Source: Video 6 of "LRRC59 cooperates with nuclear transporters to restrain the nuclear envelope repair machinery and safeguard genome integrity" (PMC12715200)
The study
The authors work with cultured human RPE1 cells (retinal pigment epithelium) and ask which proteins act when the nuclear envelope breaks and is repaired. They use proximity proteomics, gene knockdown by siRNA, drugs and live imaging.

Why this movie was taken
It compares single and combined perturbations. Cells stably express LEMD2-APEX2-mCitrine (green), a fusion of LEMD2, a transmembrane protein of the inner nuclear membrane. Four panels: left, control siRNA (siCon); right, siRNA against LRRC59 (siLRRC59 #1), a transmembrane protein of the ER and inner nuclear membrane; top, no drug (- LMB); bottom, with Leptomycin B (+ LMB), which inhibits the nuclear export receptor XPO1. Only green is shown, with no separate rupture or DNA marker. Whether lamin B1 was also depleted is not stated for this movie. Spinning disk confocal; the printed clock runs from -20 to 180 min, about 2 min per frame, with rupture at 0 min. Scale bar 10 µm.

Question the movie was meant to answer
How does the LEMD2 signal behave before and after a nuclear envelope rupture, and does this differ between the four conditions?

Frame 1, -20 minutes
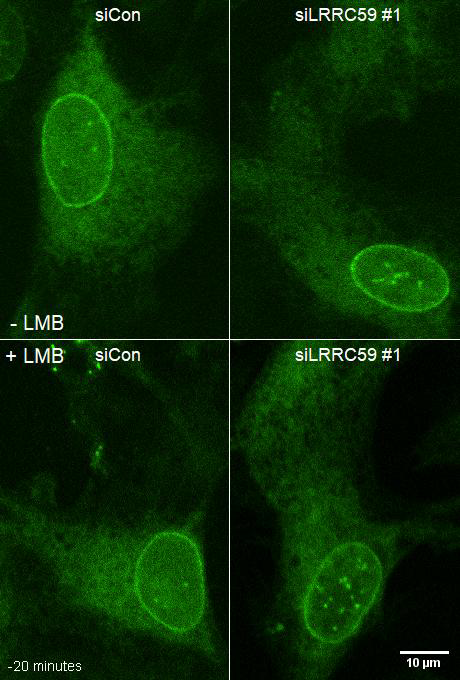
Each nucleus is enclosed by a double membrane continuous with the ER, and LEMD2 sits in its inner leaflet, held next to lamina and chromatin. From other work, when the envelope tears, cytosolic BAF coats the exposed DNA and gathers LEM-domain proteins such as LEMD2. LEMD2 in turn binds CHMP7, which nucleates the ESCRT-III polymers that help close the hole. XPO1 normally exports CHMP7, keeping it away from LEMD2 until a breach mixes the compartments. Leptomycin B should therefore let CHMP7 build up inside intact nuclei, while LRRC59 knockdown asks whether this membrane protein shapes LEMD2's behaviour at the tear.

Twenty minutes before rupture, all four envelopes look closed: LEMD2 traces a smooth, continuous rim, with a weaker cytoplasmic signal that probably includes the ER pool, and no rim segment stands out as a repair site. The cells already differ inside the rim. Both control nuclei hold only a few faint dots, whereas the LRRC59-depleted nuclei contain brighter foci, short and partly elongated without drug, more numerous and rounder with it. These may be envelope infoldings or LEMD2 clusters; one optical plane cannot separate them. With one main cell per condition, the difference could also be cell-to-cell variation.

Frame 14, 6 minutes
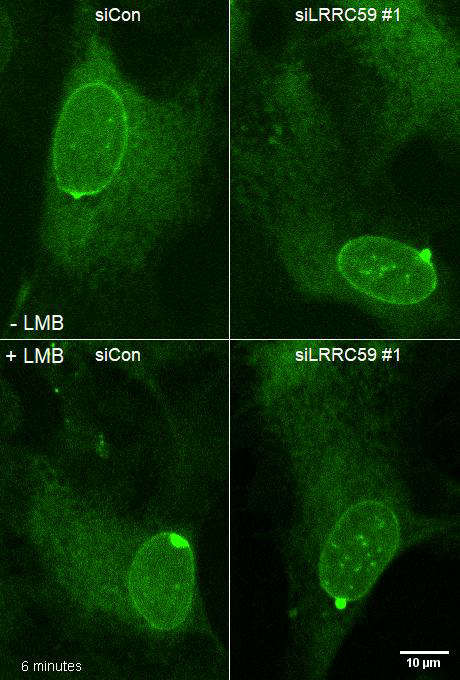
All four envelopes tear between -2 and 0 min: LEMD2 gathers at one site per nucleus in the first frame at 0 min, at or near an end of the long axis. In other work, high curvature dilutes the lamina and favours rupture there (PMC8928808). The rupture itself is inferred from this recruitment and the clock. Such speed suggests capture of existing LEMD2 diffusing through the joined ER and nuclear membranes, probably by BAF on exposed DNA, rather than new synthesis.

The untreated control and both LRRC59-depleted nuclei all begin with a LEMD2-coated bead bulging outward, perhaps over herniated chromatin. They differ in what follows: the control's bead flattens into a small cap on the rim by 6 min, while the depleted nuclei keep a compact, bright ball. LRRC59 loss therefore accompanies slower flattening, not the protrusion itself. The control with Leptomycin B instead builds an inward patch of about 9 µm² by 6 min, consistent with nuclear CHMP7 already being available to assemble with LEMD2. The internal foci in the depleted nuclei persist, so they look like separate, pre-existing structures rather than repair sites. Closure cannot be judged without a leakage marker.

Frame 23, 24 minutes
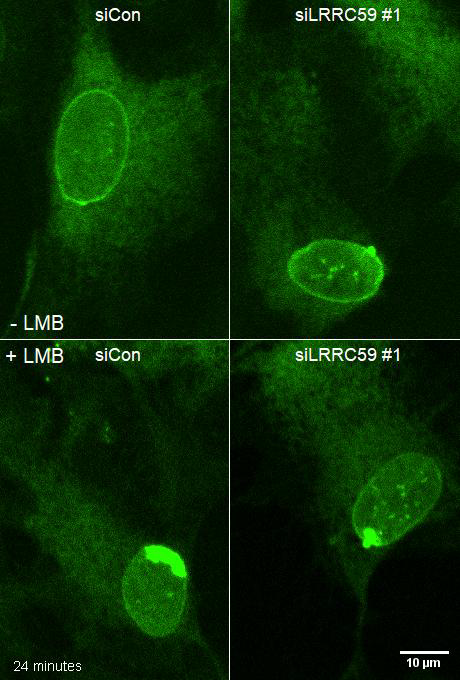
Without Leptomycin B, the repair site now disperses its LEMD2; with the drug, LEMD2 keeps accumulating. In the untreated control, the cap thins to a slight thickening of an otherwise even rim. The untreated LRRC59-depleted nucleus shrinks its protruding ball to a small bump, while the neighbouring rim brightens, so LEMD2 is probably spreading back into the envelope. This fits a resealed envelope with CHMP7 re-exported, though neither is visible here; in the study's recording with a leakage marker, drug-free control and depleted nuclei both exclude the marker again within about 4 min.

In the drug-treated control, the patch extends along the nuclear end into a thick crescent of about 33 µm². Probably CHMP7 trapped inside keeps polymerising with LEMD2; whether the hole has closed is unknown. The rim far from the tear fades in both drug-treated nuclei by about 20 min, suggesting it supplies LEMD2. The control nucleus also shrinks in section by about 17%, perhaps losing nucleoplasm through the tear, although a shift in optical plane could contribute.

LRRC59 depletion with drug yields a smaller deposit, about 14 µm²: the ball becomes irregular and extends inward. LRRC59 may therefore support this overgrowth, but one cell cannot exclude a smaller tear.

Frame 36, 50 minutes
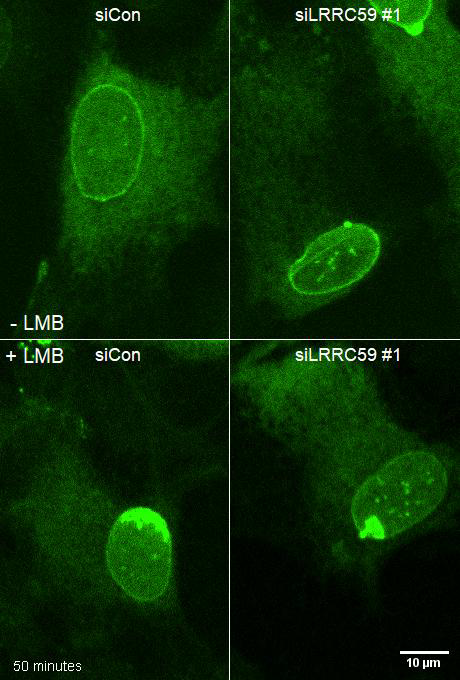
Recovery and persistence now separate by drug treatment. Without Leptomycin B, the control envelope returns to a nearly even rim, so its LEMD2 has been released from the repair site. The LRRC59-depleted nucleus keeps a small, bright bead on its surface, perhaps a leftover herniation or membrane remnant that clears slowly. As this nucleus turns and narrows, a crease appears beside its rim from about 42 min, suggesting envelope folding from mechanical load or lost volume. A neighbouring nucleus moving into view carries a similar protruding bulb, so this shape is not unique to one cell, though its rupture time is unknown.

With the drug, the control crescent now spreads across the whole nuclear end, and its inner edge becomes ragged, with short projections into the nucleus. Continued CHMP7–LEMD2 assembly may be pulling inner membrane inward, as reported elsewhere. Saturation hides whether more LEMD2 is still arriving. The LRRC59-depleted deposit consolidates into a modestly larger wedge but remains local, strengthening the case for limited spread rather than failed recruitment.

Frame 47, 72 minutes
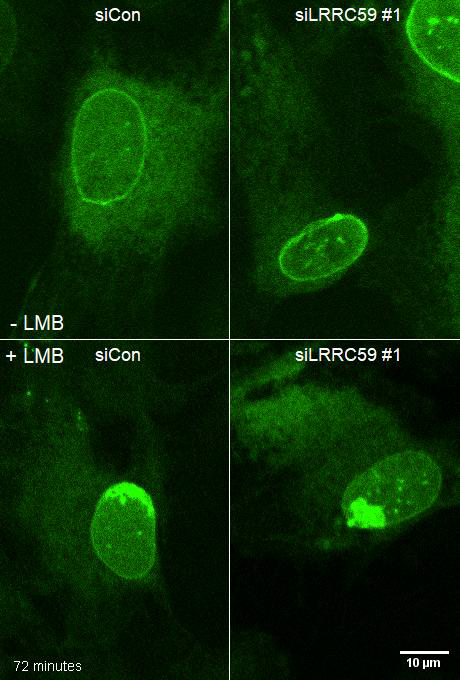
The LRRC59-depleted nucleus with Leptomycin B now enters a late growth phase. Its deposit changes modestly until about 60 min (about 21 µm²), then swells into a broad, lobed mass of about 37 µm² by 72 min, matching the drug-treated control's crescent in area. This corrects my reading that depletion keeps the deposit small: growth is delayed instead. Trapped CHMP7 may keep assembling with LEMD2 at a hole that has stayed open, or the site may have torn again and drawn in a second wave; without a leakage marker, none of these can be confirmed. Most internal foci still lie apart from it.

The drug-treated control has passed its plateau. Its crescent covered about 40 µm² between 44 and 60 min and is now slightly smaller, though clumps persist along the inner edge, perhaps because free LEMD2 is running short.

Without the drug, the control rim stays even. The LRRC59-depleted nucleus keeps its bead, but a fresh fold runs beside it and the bead looks flatter, so tilting of the nucleus probably hides a structure that has barely changed. Its neighbour also contains bright internal foci, so these are not peculiar to one cell.

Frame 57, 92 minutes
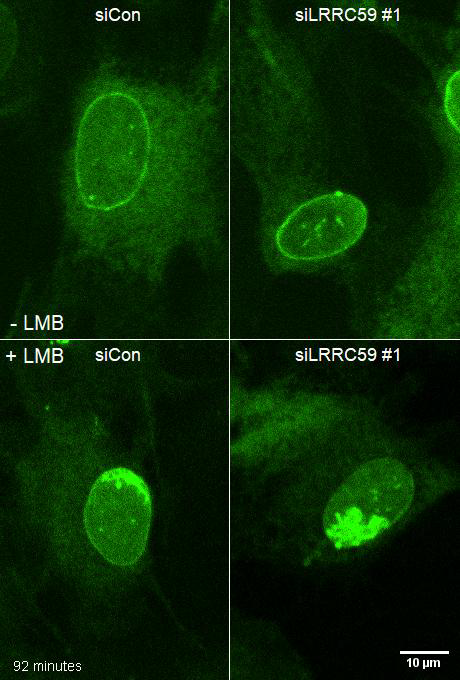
With Leptomycin B, the LRRC59-depleted nucleus keeps assembling LEMD2 at its original rupture site. From about 76 min the compact mass becomes branched, with blunt lobes pushing into the nucleus and along its edge, until by 92 min the deposit covers about 62 µm², nearly twice the drug-treated control's crescent. Gradual expansion from one place favours sustained CHMP7–LEMD2 assembly with inner-membrane remodelling over a sudden new tear, though small repeat openings remain possible. LRRC59 is therefore not required for overgrowth in this cell; its loss may alter timing or shape. The remaining rim is hard to tell from the nucleoplasm, and the internal foci outside the deposit begin to dim, consistent with both giving up LEMD2 to it.

The drug-treated control's crescent stops growing and thins slightly, perhaps through slow turnover or a shift in focal plane.

Without the drug, the control rim stays even. The LRRC59-depleted nucleus rounds up and loses its crease, suggesting reversible folding. Its bead stands out again, so a small LEMD2-rich remnant persists, and its internal foci keep their brightness.

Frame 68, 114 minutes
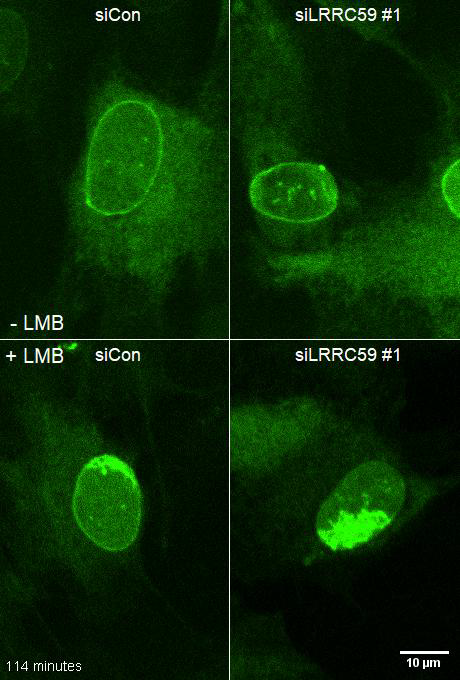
The LRRC59-depleted nucleus with Leptomycin B keeps growing its deposit while filling it in. Its branched LEMD2 lobes merge into a dense wedge spanning the nuclear end, with a finely ragged inner edge, and the area rises from about 62 to 75 µm², more slowly than before. Continued CHMP7–LEMD2 assembly could be packing inner membrane between the lobes, although saturation hides how much LEMD2 is still arriving. The rest of the rim stays faint and the remaining internal foci dim further, consistent with a depleted mobile pool. The drug-treated control's crescent keeps thinning and breaking into clumps while its opposite rim starts to brighten slightly, so slow release of LEMD2 now seems likelier than a focal shift alone, though far slower than the drug-free dispersal.

Without drug, the LRRC59-depleted nucleus folds again: between 100 and 104 min a second LEMD2 line appears inside the end beside the bead, then weakens by 114 min. The nucleus turns as neighbouring cytoplasm advances beneath it, so mechanical load is a plausible cause. The bead persists without a new burst of recruitment, arguing against another large rupture. The untreated control stays nearly even, with only a slight, brief accent at one corner.

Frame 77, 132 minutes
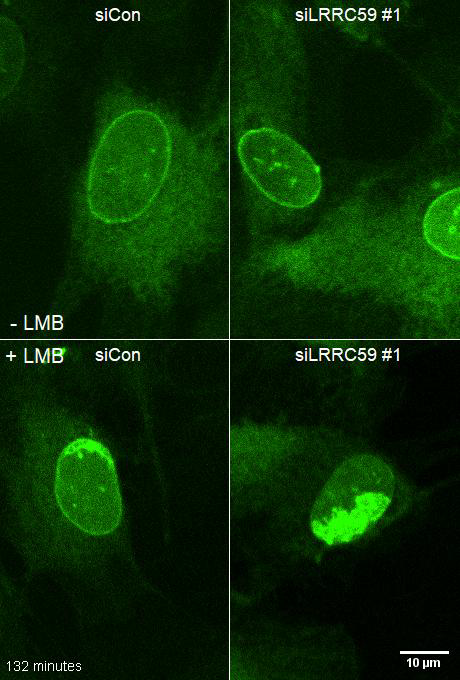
The LRRC59-depleted nucleus with Leptomycin B is still enlarging its LEMD2 deposit, from about 75 to 88 µm², chiefly by advancing along one long side. Its fine inner projections give way to a denser, blunt-lobed edge. Growth therefore continues at roughly its earlier pace although the rim is already nearly empty, so LEMD2 probably also arrives from the internal foci, the ER or new synthesis; a slow roll of the nucleus could add to the apparent spread. The drug-treated control's crescent holds its area but loses brightness, and its opposite rim gains some, consistent with slow release of LEMD2 back to the envelope.

Without drug, change is mechanical. The LRRC59-depleted nucleus turns by roughly 40 degrees and loses its second LEMD2 line between 116 and about 122 min, so this fold also opens out, as the earlier crease did. The bead and internal foci turn with the nucleus, which suggests that the bead is anchored in the envelope or the chromatin beneath it and is not a loose cytoplasmic fragment. Folding and unfolding bring no new LEMD2 recruitment, so neither visibly reopens a hole. The untreated control's corner accent fades, leaving an even rim.

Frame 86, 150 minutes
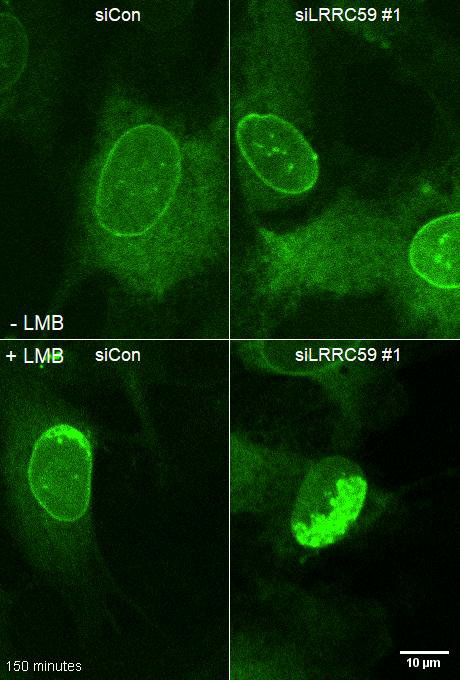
The drug-treated, LRRC59-depleted nucleus keeps enlarging its LEMD2 deposit, which now covers about 102 µm², up from 88 at 132 min, and reaches farther up one long side while its inner edge becomes more deeply lobed. CHMP7–LEMD2 assemblies are probably spreading along the inner membrane. The nucleus also turns and narrows slightly, so a roll could bring more of the same mass into the optical plane, but the rise continues an almost unbroken trend since 60 min. The opposite rim stays very faint and few internal foci remain outside the deposit, so LEMD2 does not visibly return to either.

The drug-treated control does the reverse. Its crescent keeps a similar area but dims, while the opposite rim brightens clearly, so LEMD2 is probably leaving the deposit and refilling the envelope even with export blocked. The inner clumps persist.

Without drug, the control rim remains even. The LRRC59-depleted nucleus keeps its small bead and develops a shallow dent at the far end, with no LEMD2 burst there, so this looks like mild deformation, not a new large rupture.

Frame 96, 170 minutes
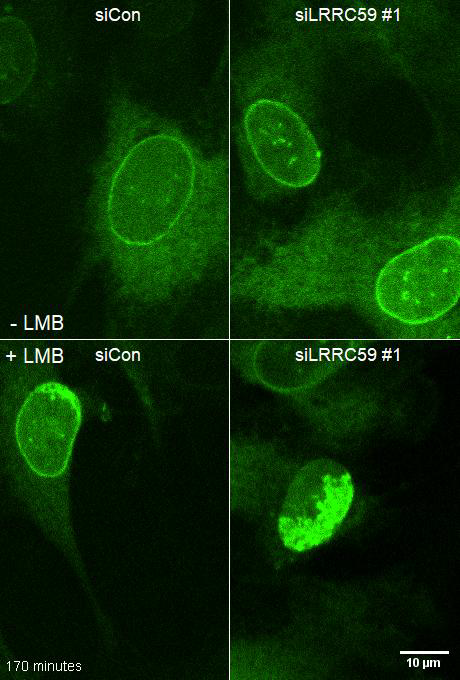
The two drug-treated nuclei now part in how they handle LEMD2. The control has refilled its envelope: the rim opposite the crescent, drained within 20 min of rupture, is back near its pre-rupture brightness by about 164 min, while the brightest part of the crescent has shrunk from about 30 µm² at 50 min to 16. LEMD2 is probably released slowly from the deposit, although the narrowing of the nucleus could sharpen its rim a little. This cell also migrates with the crescent-bearing end leading, drawing its cytoplasm into a long, tapering tail, and one long side of the nucleus becomes concave, probably under cytoskeletal load. The crescent travels with the nucleus and keeps its inner clumps, so it behaves as an envelope-anchored assembly. Bending brings no second LEMD2 focus, which argues against another large rupture.

The drug-treated, LRRC59-depleted deposit still gains ground slowly, to about 111 µm² or half the nuclear section, filling one end and one long side; the opposite rim remains very faint.

Without drug, the LRRC59-depleted nucleus smooths out its dent by about 164 min, another reversible deformation, yet keeps its bead. The control rim stays even.

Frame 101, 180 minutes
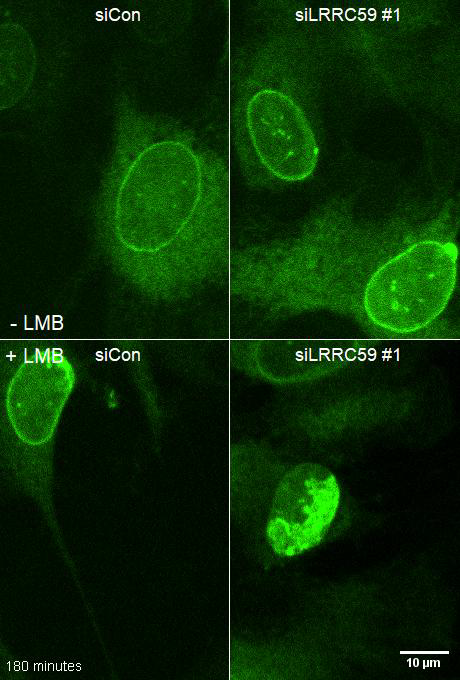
Over the last ten minutes, the drug-treated, LRRC59-depleted nucleus opens up part of its LEMD2 deposit, whose area levels off at 111–116 µm². Near the original rupture end, the dense mass gives way from about 176 min to a rounded loop around a dimmer core. LEMD2-rich membrane may be folding around a pocket of nucleoplasm or chromatin, though a slight roll of the nucleus could expose the same shape. The deposit still fills one end and a long side, while the opposite rim stays faint, so this is rearrangement without disassembly.

The drug-treated control cell keeps migrating crescent-end first as its tail thins. Its crescent persists in dimmer form beside a bright rim.

Without drug, the control rim stays even and the LRRC59-depleted nucleus retains its bead. Its neighbour's bright bulb comes into view as that nucleus shifts, probably the one seen earlier.

Three hours after rupture, Leptomycin B separates lasting LEMD2 assemblies from near-complete dispersal. With drug, the control gives LEMD2 back to its rim, whereas the LRRC59-depleted nucleus does not and builds a larger, delayed deposit; without drug, LRRC59 loss accompanies a residual bead. One main cell per condition cannot establish either effect.

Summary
LEMD2 diffuses through the joined ER and nuclear membranes. Other work shows that BAF gathers it at tears, where it binds CHMP7 to start ESCRT-III repair; XPO1 normally keeps CHMP7 out of intact nuclei. At -20 min, all four nuclei have continuous LEMD2 rims. At 0 min, each collects LEMD2 at one site: an outward bead in the untreated control, flattened to a cap by 6 min, an inward patch in the control with Leptomycin B, and balls that stay protruding in both LRRC59-depleted nuclei. Without drug, LEMD2 mostly disperses by 24–50 min, leaving an even control rim but a slowly fading bead on the LRRC59-depleted nucleus through 180 min. With drug, the control builds a crescent that peaks near 40 µm² at 44–60 min, then dims while its drained rim refills by about 164 min. The drug-treated, LRRC59-depleted deposit stays near 20 µm² until about 60 min, then grows to about 111 µm² by 170 min, half the nuclear section, without refilling its rim. Trapped CHMP7 probably sustains this assembly.

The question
The movie answers this partly. It clearly shows the LEMD2 sequence: continuous rims at -20 min, focal recruitment by 0 min, then dispersal without Leptomycin B and persistence with it (50–180 min). LRRC59 depletion accompanies slower flattening of the first bead, a residual bead without drug, and a delayed but larger deposit with drug (18 against 40 µm² at 50 min, 62 against 34 at 92 min). Recruitment itself occurs in all four conditions. One main cell per condition, unknown tear sizes, a single optical plane and saturated signal leave the LRRC59 effect unproven. This movie has no leakage, CHMP7 or ESCRT-III marker, and Leptomycin B blocks many other exports. In the study's companion recordings, drug-free control and depleted nuclei exclude a leakage marker again within about 4 min, and a drug-free depleted nucleus regains a nuclear marker within about 6 min. A depleted nucleus with drug regains it only partly by 180 min, so overgrowth may go with delayed sealing.

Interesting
First, the drug-treated control and LRRC59-depleted nuclei both drain LEMD2 from the far rim within about 20 min, but only the control refills it (130–164 min). In the depleted nucleus the internal foci also dim from about 80 min as the deposit expands, while those in the untreated depleted nucleus stay bright. The deposit may drain both pools, and LRRC59 may help release LEMD2; rim loss is secure, the LRRC59 role is a guess from one cell. Photoconverting LEMD2 in the rim, foci or deposit, with z-stacks and replicate cells, would test this.

Second, internal foci precede rupture in both LRRC59-depleted nuclei and appear in a neighbour in the same condition. LRRC59 loss might promote envelope infolding or LEMD2 clustering, but a depleted nucleus in a companion recording has only a few dots; confidence is low. Count foci across many cells, add a second siRNA and rescue, and use electron microscopy.

Third, the untreated LRRC59-depleted nucleus creases and dents repeatedly (about 42–164 min) without a new LEMD2 burst. Its envelope may tolerate bending after repair; confidence is moderate. Compress nuclei while imaging a nuclear-localised leakage reporter and lamins.

